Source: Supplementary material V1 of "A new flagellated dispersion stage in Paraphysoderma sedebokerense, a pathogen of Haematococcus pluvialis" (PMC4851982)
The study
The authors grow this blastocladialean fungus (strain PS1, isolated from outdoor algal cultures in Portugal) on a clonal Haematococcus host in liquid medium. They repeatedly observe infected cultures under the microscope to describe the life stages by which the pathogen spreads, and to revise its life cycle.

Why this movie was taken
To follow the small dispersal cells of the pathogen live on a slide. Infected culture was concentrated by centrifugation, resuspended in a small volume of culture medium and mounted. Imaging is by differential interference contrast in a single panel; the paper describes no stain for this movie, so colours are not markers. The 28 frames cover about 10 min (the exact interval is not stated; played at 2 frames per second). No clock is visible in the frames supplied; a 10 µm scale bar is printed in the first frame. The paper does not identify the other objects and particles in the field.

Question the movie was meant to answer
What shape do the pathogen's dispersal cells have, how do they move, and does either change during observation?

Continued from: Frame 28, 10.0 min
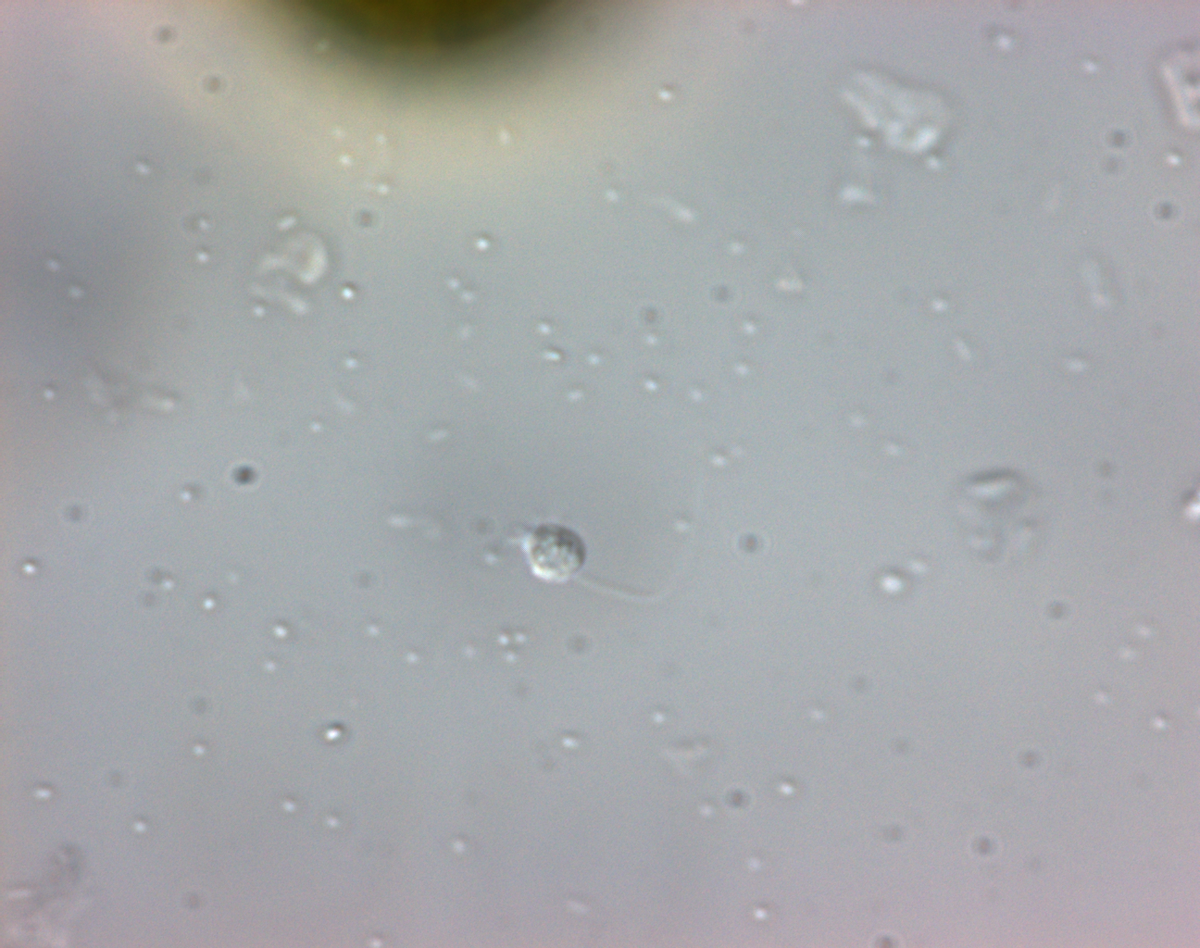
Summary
The *Paraphysoderma* dispersal cell combines a wall-less, deformable body with a single long flagellum, and over 10 min it reshapes continually but hardly travels. Probably local actin assembly or cytoplasmic pressure pushes out clear lobes, and cortical contraction withdraws them. From 0.0 to 2.2 min the cell moves its lobe from side to side, rounds up and stretches again. At 2.6 min it leads with its flagellar end, and by 3.3 min the flagellum trails again. It is a 7-8 µm cylinder with a stable front lobe from 4.4 to 5.6 min, loses the lobe and swings about its rear by 5.9 min, then at 6.3 min is a lumpy body with forked projections. From 6.7 min its flagellum clearly points well over 90° away from its direction at 5.9 min. A large lobe, present from 7.0-7.4 min, balloons and is withdrawn by 9.3 min. The cell ends as a near-sphere with one or two spikes, its granular body 1-1.5 µm from its starting place. Its flagellum is still attached and bends into a hook near the end. A second body about 40 µm away, probably an amoeboid cell without a visible flagellum, also reshapes throughout and moves about 6 µm to the edge of the field after 5.9 min.

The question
The movie answers partly. Shape is clear for this one cell: a granular body, round at about 4-5 µm when compact, with one flagellum of about 17-20 µm, changing among round, oblong and lobed forms (0.0, 2.2, 4.4, 7.4, 10.0 min). Movement is amoeboid: lobes form and retract, and the body pivots and makes shifts of up to 3 µm that largely cancel. The leading side changes repeatedly (1.1, 2.6, 6.3 min), but no switch between swimming and crawling is seen. Sustained swimming is excluded here, but frames about 22 s apart could miss brief beating. The flagellum is visible only near its base at 2.6 and 6.3 min, both times during a large reorientation, so short bouts of beating are possible. Flagellar loss, encystment and host contact are not seen. In this species, cells bearing both pseudopodia and a long flagellum-like process are regarded as intermediates between fast-swimming zoospores and amoeboid swarmers (PMC6446968). This cell fits that form, but the movie does not show the conversion.

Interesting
First, amoeboid reshaping does not require flagellar loss. In the chytrid *Batrachochytrium*, flagellated zoospores also make pseudopods and can switch between crawling and flagellar motility in both directions (PMC5461030), whereas the sanchytrid fungi drag a non-motile pseudocilium (PMC8371127). The late hook suggests a slowly active axoneme here. Retention is certain; activity is a guess. High-speed imaging, with and without a dynein inhibitor such as ciliobrevin, could test it.

Second, the large lobe becomes a ball on a neck between 7.8 and 9.3 min, suggesting a pressure-driven bleb, whereas the earlier thin sheets look more actin-driven. In *Batrachochytrium*, actin-filled pseudopods are irregular rather than spherical (PMC5461030), which fits that distinction. The cell may use both kinds of protrusion. My confidence is low to moderate. Actin imaging, Arp2/3 inhibition and myosin inhibition could separate them.

Third, the cell cycles through fronts with almost no net travel and no approach to the probable host about 35 µm away. It may lack grip or confinement, sense no cue, or be stressed by mounting. *Batrachochytrium* zoospores migrated rapidly when sandwiched between closely spaced coverslips (PMC5461030), so lack of confinement is plausible. The second body moves farther on the same slide, so the mount probably does not stop all amoeboid movement. Low displacement is certain; its cause is unknown. Tracking many cells on adhesive, non-adhesive and confining surfaces, with and without a gradient of host exudate, would distinguish these.

